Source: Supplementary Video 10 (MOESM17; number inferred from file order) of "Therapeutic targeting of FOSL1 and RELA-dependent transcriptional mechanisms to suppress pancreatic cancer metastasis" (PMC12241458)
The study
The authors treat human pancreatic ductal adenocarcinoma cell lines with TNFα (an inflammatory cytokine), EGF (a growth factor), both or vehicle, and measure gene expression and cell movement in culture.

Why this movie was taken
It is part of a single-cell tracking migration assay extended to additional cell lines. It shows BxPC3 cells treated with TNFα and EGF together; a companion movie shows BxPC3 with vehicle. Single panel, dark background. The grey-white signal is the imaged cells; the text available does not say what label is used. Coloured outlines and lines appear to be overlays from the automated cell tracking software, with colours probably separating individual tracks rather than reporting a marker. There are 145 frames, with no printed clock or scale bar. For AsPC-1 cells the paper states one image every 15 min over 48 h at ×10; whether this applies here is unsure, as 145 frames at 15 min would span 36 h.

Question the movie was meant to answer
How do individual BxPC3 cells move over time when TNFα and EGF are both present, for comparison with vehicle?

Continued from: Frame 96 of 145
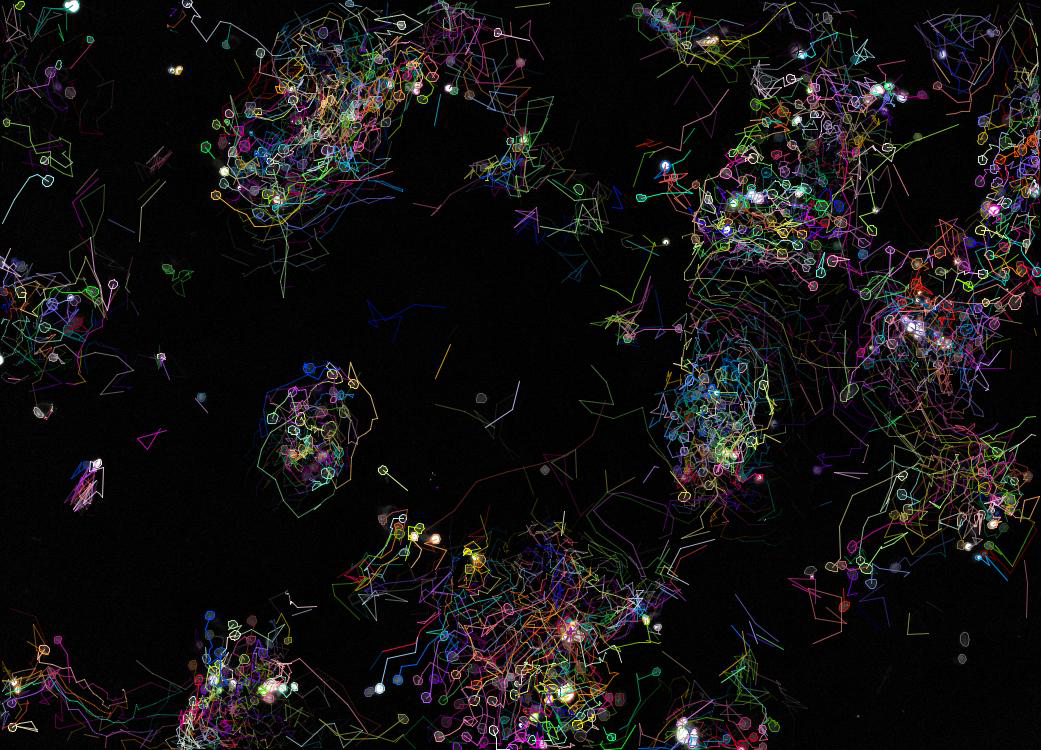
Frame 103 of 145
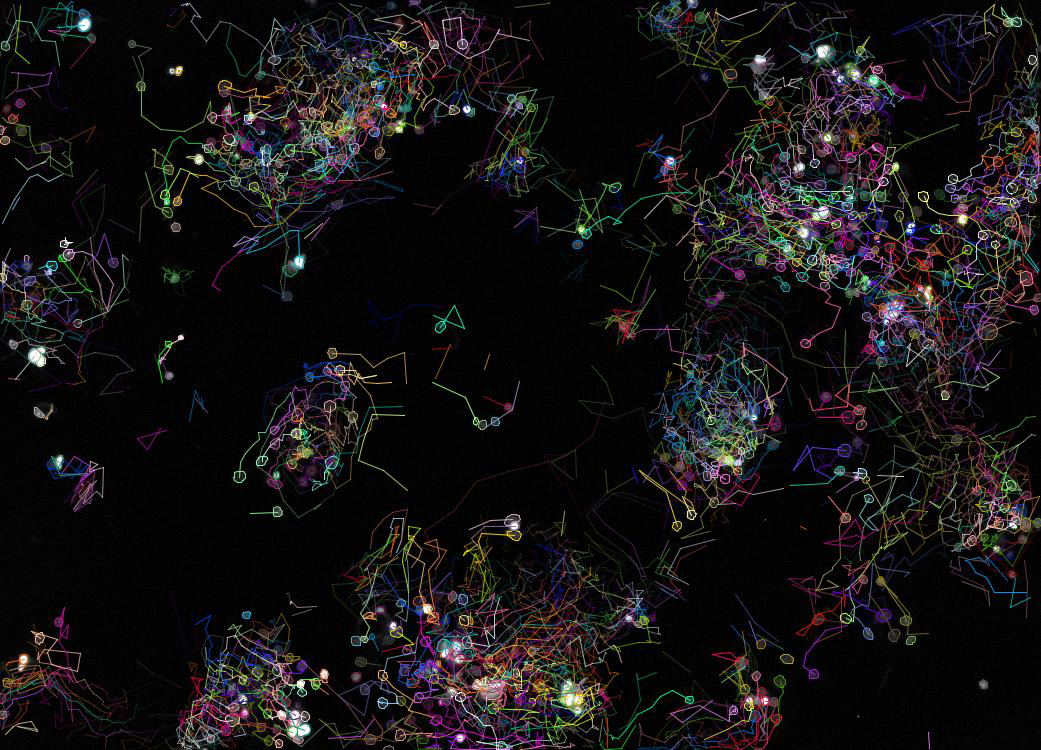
The right-hand BxPC3 network is rewiring rather than simply pulling apart, as my last note implied. The column shifts down and sideways, and by frames 101-103 nuclei bridge its lower flank to the right-edge island, while the gap to the compact cluster below stays nearly empty. Junctions lost on one side are thus probably replaced wherever advancing margins meet, though the label shows no junctions. The compact cluster holds together but lets a few nuclei leave its lower edge.

Below the right-edge island, the lower group keeps spreading away from its neighbours, and several single cells occupy the open ground around it. One nucleus also leaves the column's lower margin alone. This looks like modest dispersal from free edges, still not scattering.

The small group beside the bottom sheet streams down and merges with its flank. The upper-left island spreads outward on its left side. A bright clump appears abruptly beside the left-edge island at frame 102, probably another drifting, weakly attached one.

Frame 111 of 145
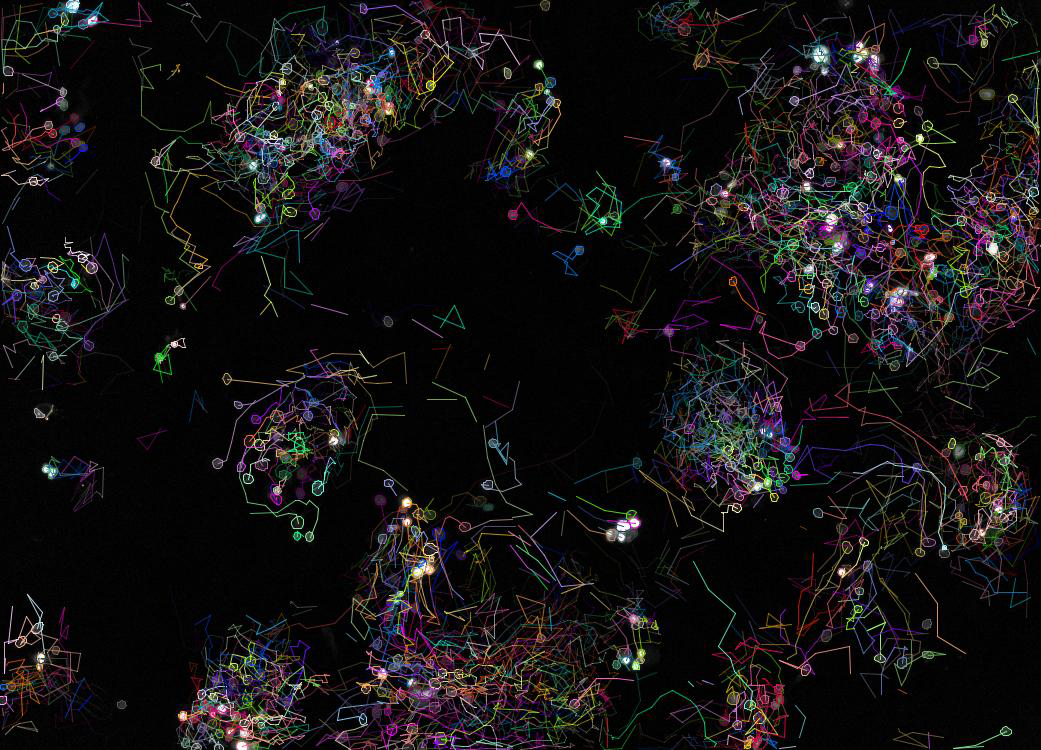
BxPC3 cells in the bottom sheet now pull in different directions. Nuclei on one flank climb as a narrow column led by compact bright cells, while most of the sheet's centre empties, probably by continuing down out of view. Its downward reversal was therefore not shared by every cell, and separate free margins may each recruit their own leaders.

On the right, the dispersal I described is partly temporary: several singles beyond the compact cluster follow parallel, curving paths and rejoin the lower right-edge group, although other cells below keep moving outward. The column's bridge to the right-edge island holds, so that new contact has lasted. Two cells leave the upper-left island's flank and travel down together, a small true escape.

A bright multicellular clump lifts off the sheet between frames 104 and 106, crosses its margin, then veers sideways. Another appears to swing from the upper-left island to the left-of-centre one. Such fast arcs fit drifting, poorly attached cells; including them would inflate migration speed.

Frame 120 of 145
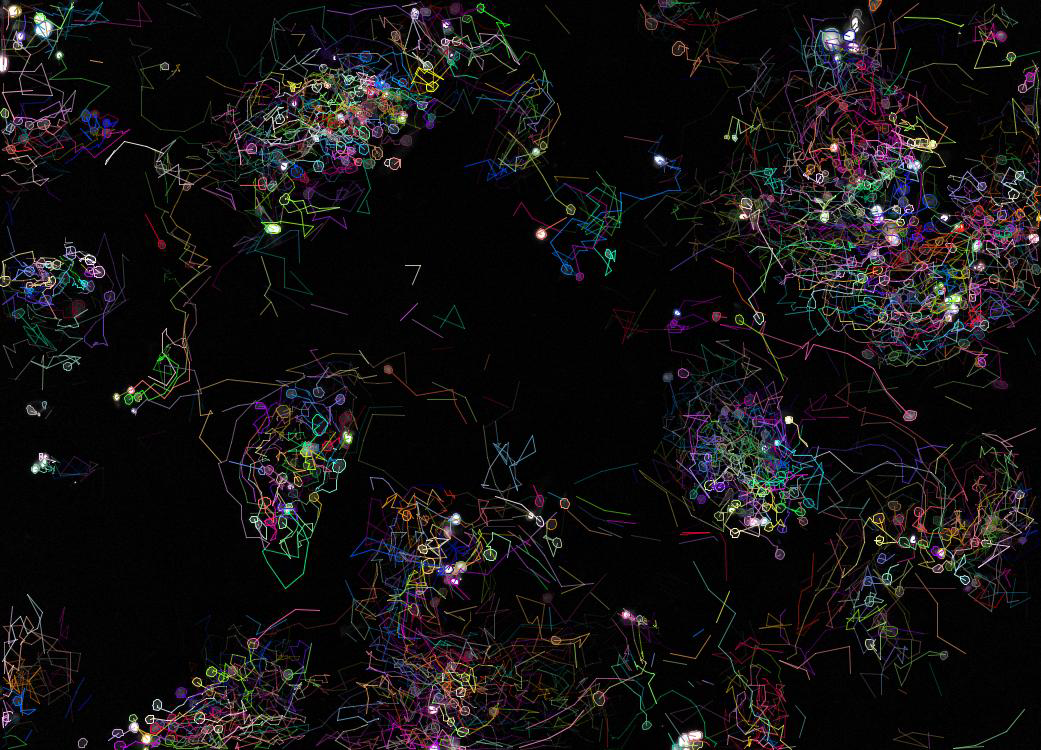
The BxPC3 column and right-edge island now pull into one continuous mass. Nuclei along the column's lower half sweep sideways toward the island on nearly parallel, arcing tracks, leaving its outer flank sparse. The bridge therefore supports directed bulk flow, probably because junctions there transmit pull between the two groups. The lower right-edge group moves outward to meet the cells spread beside it, so that dispersal is again being reversed.

Escape and re-aggregation coexist. One cell leaves the column's underside and steadily crosses the gap toward the lower group. The two escapees from the upper-left island reach a single cell, and the small party continues downward and outward, so escape need not mean lasting solitude. The left-of-centre island draws in its outer flank and elongates, while the bottom sheet's narrow column veers sideways and loosens at its tip.

The bright clump swings close to the compact cluster, is not captured, then sweeps down toward the bottom edge, which again fits drift.

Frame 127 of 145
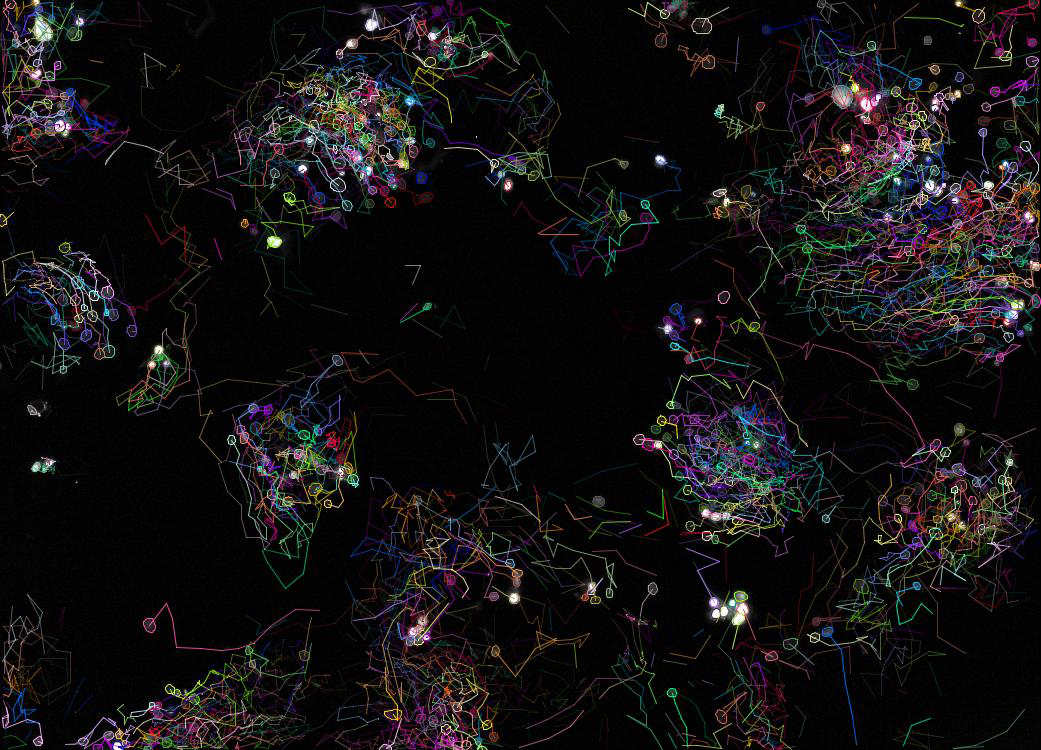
The right-hand BxPC3 mass continues its bulk flow until much of the source is spent. Nuclei from the column's lower half keep filing sideways along parallel tracks and crowd toward the right edge, leaving ground marked by old tracks but few nuclei. The upper column stays populated, so the transfer is partial. Cells probably pull together through intact junctions, although some may be leaving view.

Smaller groups gather themselves in. The lower right-edge group rounds into a compact island, and the cell crossing the gap reaches its upper margin. The left-of-centre island withdraws from its pointed tip, perhaps because contractility now outweighs protrusion there. At the left edge, nuclei sweep together along nested arcs onto open ground, while one cell rides over the compact cluster's top and down its far flank.

The escapee party turns back upward, so its outward course was temporary. The bright clump leaves view at the bottom edge by frame 122. Two bright clumps enter there at frame 124 and rise together to just below the compact cluster by frame 127, crossing several nuclear diameters per frame. Their matched, fast course again fits drift, and they need not be the same bodies.

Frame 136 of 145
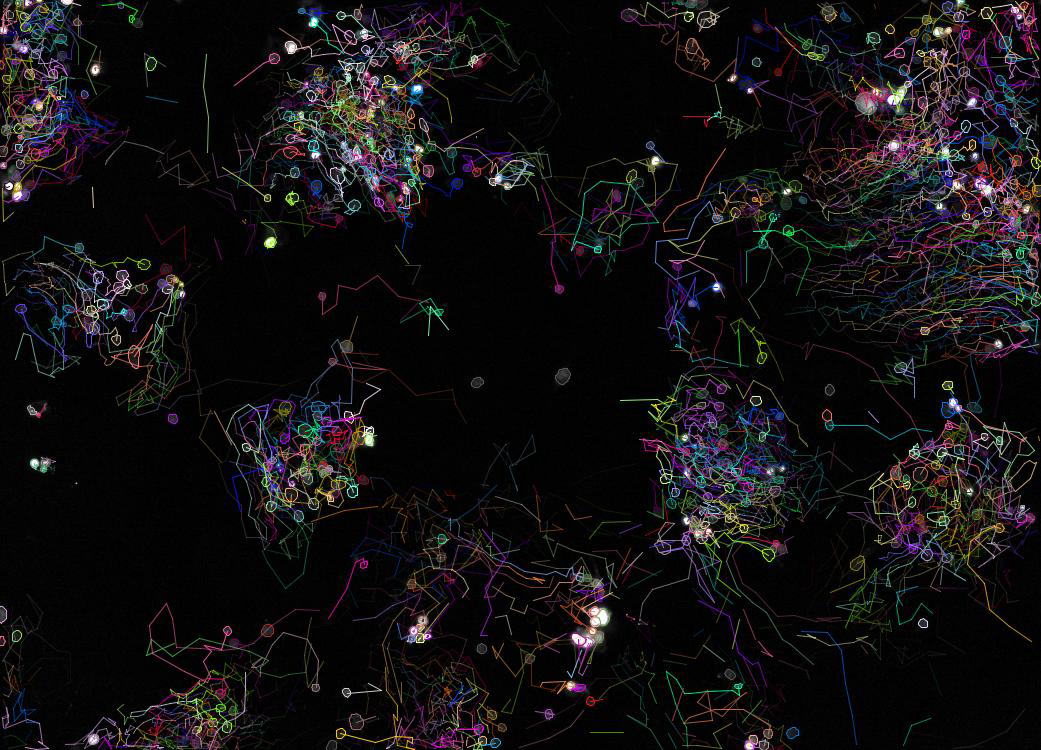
The upper part of the right-hand BxPC3 column now follows its lower half. Nuclei on its outer flank shift toward the right edge, leaving a broad field of nearly parallel tracks with few cells, so the transfer I called partial is close to complete. Recruitment that passes backward through the group fits pull transmitted across intact junctions, though cells each following the same cue would look similar.

The escapee party keeps climbing while nuclei of the left-edge island spread toward it, and the two meet by about frames 133-135. Escape again ends in re-aggregation. Nuclei also refill the upper-left margin of the view, so the group that had left there is returning. The compact cluster and lower right-edge island stay rounded, with mostly local shuffling.

The bright clump touches the compact cluster near frame 130, leaves, and reaches other bright bodies above the bottom sheet by frame 133. Weakly attached cells thus seem to stick more readily to each other than to spread islands, perhaps through debris or exposed DNA.

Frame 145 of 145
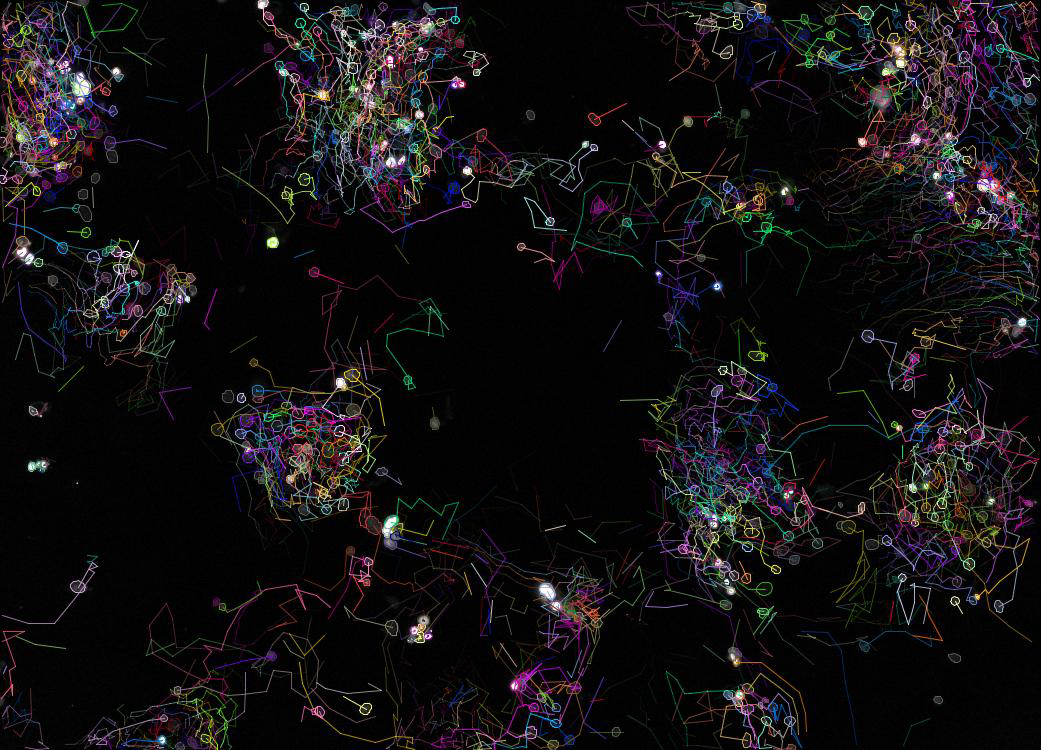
BxPC3 cells finish as they began, as cohesive but mobile islands that keep remodelling their contacts. The returning upper-left group and the left-edge island approach each other, with scattered nuclei now narrowing the gap. The left-of-centre island fills out into a compact round form, probably as contractility and adhesion even out its margin. The compact right-of-centre cluster loses that shape: its nuclei shift toward the lower margin and thin above, while a few occupy the space toward the rounded right-edge island. On the column's vacated ground, only fading tracks and few nuclei remain.

One cell between islands travels downward at about two nuclear diameters per frame through frames 139-144, so fast free migration persists without wholesale scattering.

The bright bodies above the bottom sheet split by frame 139, and one clump reaches the left-of-centre island's lower edge by frame 145. That weakens my claim that they stick preferentially to each other.

Vehicle cells in the companion field also end as cohesive islands, but their local movement over these late frames is less than half as large per frame, roughly 4 against 10 pixels, about a third of a nuclear diameter against nearly one. That comparison, one field each, supports greater motility with TNFα plus EGF while cohesion is largely kept.

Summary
BxPC3 cells behave as cohesive epithelial groups that travel, fuse and part again. Time is given in frames because the interval is uncertain (at 15 min per frame, the movie would span about 36 h). At frame 1 they form small, compact islands. By frames 19-37 the islands spread, collide and merge. Detectable nuclei in the field roughly double by frames 60-70, probably by division plus arrivals, and then stop rising; loss from view, death or undercounting in crowded sheets could each explain that plateau. Around frames 42-66 larger sheets migrate with nearly parallel tracks, then turn as units, often after contact. By frames 73-75 the right-hand islands join, but that link thins by frame 87 and parts by frame 96. A new bridge forms by frame 103, and through it the column flows toward the right edge during frames 111-136. A few cells escape, several rejoin groups, and no island scatters wholesale. By frame 145 multicellular islands persist. Cadherin junctions probably transmit pull between neighbours while EGFR signalling supports protrusion, though this nuclear-like label shows neither junctions nor signalling.

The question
With TNFα and EGF both present, individual BxPC3 cells move mainly as members of groups. Inside compact islands their nuclei mostly shuffle locally, with little net displacement. In sheets they travel far on parallel, curving paths and often reverse (frames 52-66, 111-136). Free cells can cross open ground and then commonly join an island (frames 87-96, 111-136).

The companion vehicle movie gives the comparison. Vehicle cells also form cohesive, growing islands, some of which stream and fuse, but they move less. Median local displacement is about 10-12 pixels per frame with TNFα plus EGF (roughly one nuclear diameter) and about 4-7 with vehicle, and the gap widens late. Treated nuclei also abandon ground faster: after 16 frames about 22-34% of the area they occupied is still occupied, against 41-48% in vehicle. The number of isolated nuclei stays at about 30-40 with treatment but falls from about 30 to 20 in vehicle as islands grow. The two cues together therefore appear to increase movement and contact turnover without dissolving islands. This rests on one field per condition, with somewhat more cells at the start in the treated field, and it cannot separate TNFα from EGF. Drifting bright bodies, probable linking errors and cells leaving view make the tracked speeds of individual cells less certain than the difference in local displacement.

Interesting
1. Sheets turn after meeting other islands (frames 52-80). Contact may suppress protrusion locally, leaving free margins to lead. Confidence is moderate for the pattern and low for the mechanism. Membrane and Rac reporters, or ablation of leader cells, could separate contact inhibition from leader pull.

2. Contacts between islands seem reversible, and recruitment passes backward through the column (frames 87-136). Pull carried by adherens junctions could explain both, although a shared cue could also produce the flow. Confidence in the remodelling is high, in force transmission low. E-cadherin imaging with traction microscopy, α-catenin depletion and an ERK reporter would test it.

3. Bright bodies cross open ground in fast arcs and touch islands without lasting capture (frames 72-133). They are probably detached, perhaps dying cells, and might reflect TNFα toxicity. Confidence in drift is fairly high, in death low. Annexin V or a caspase reporter, caspase inhibition, and counts in vehicle and single-cytokine wells would test this and show how much these bodies inflate tracked speed.

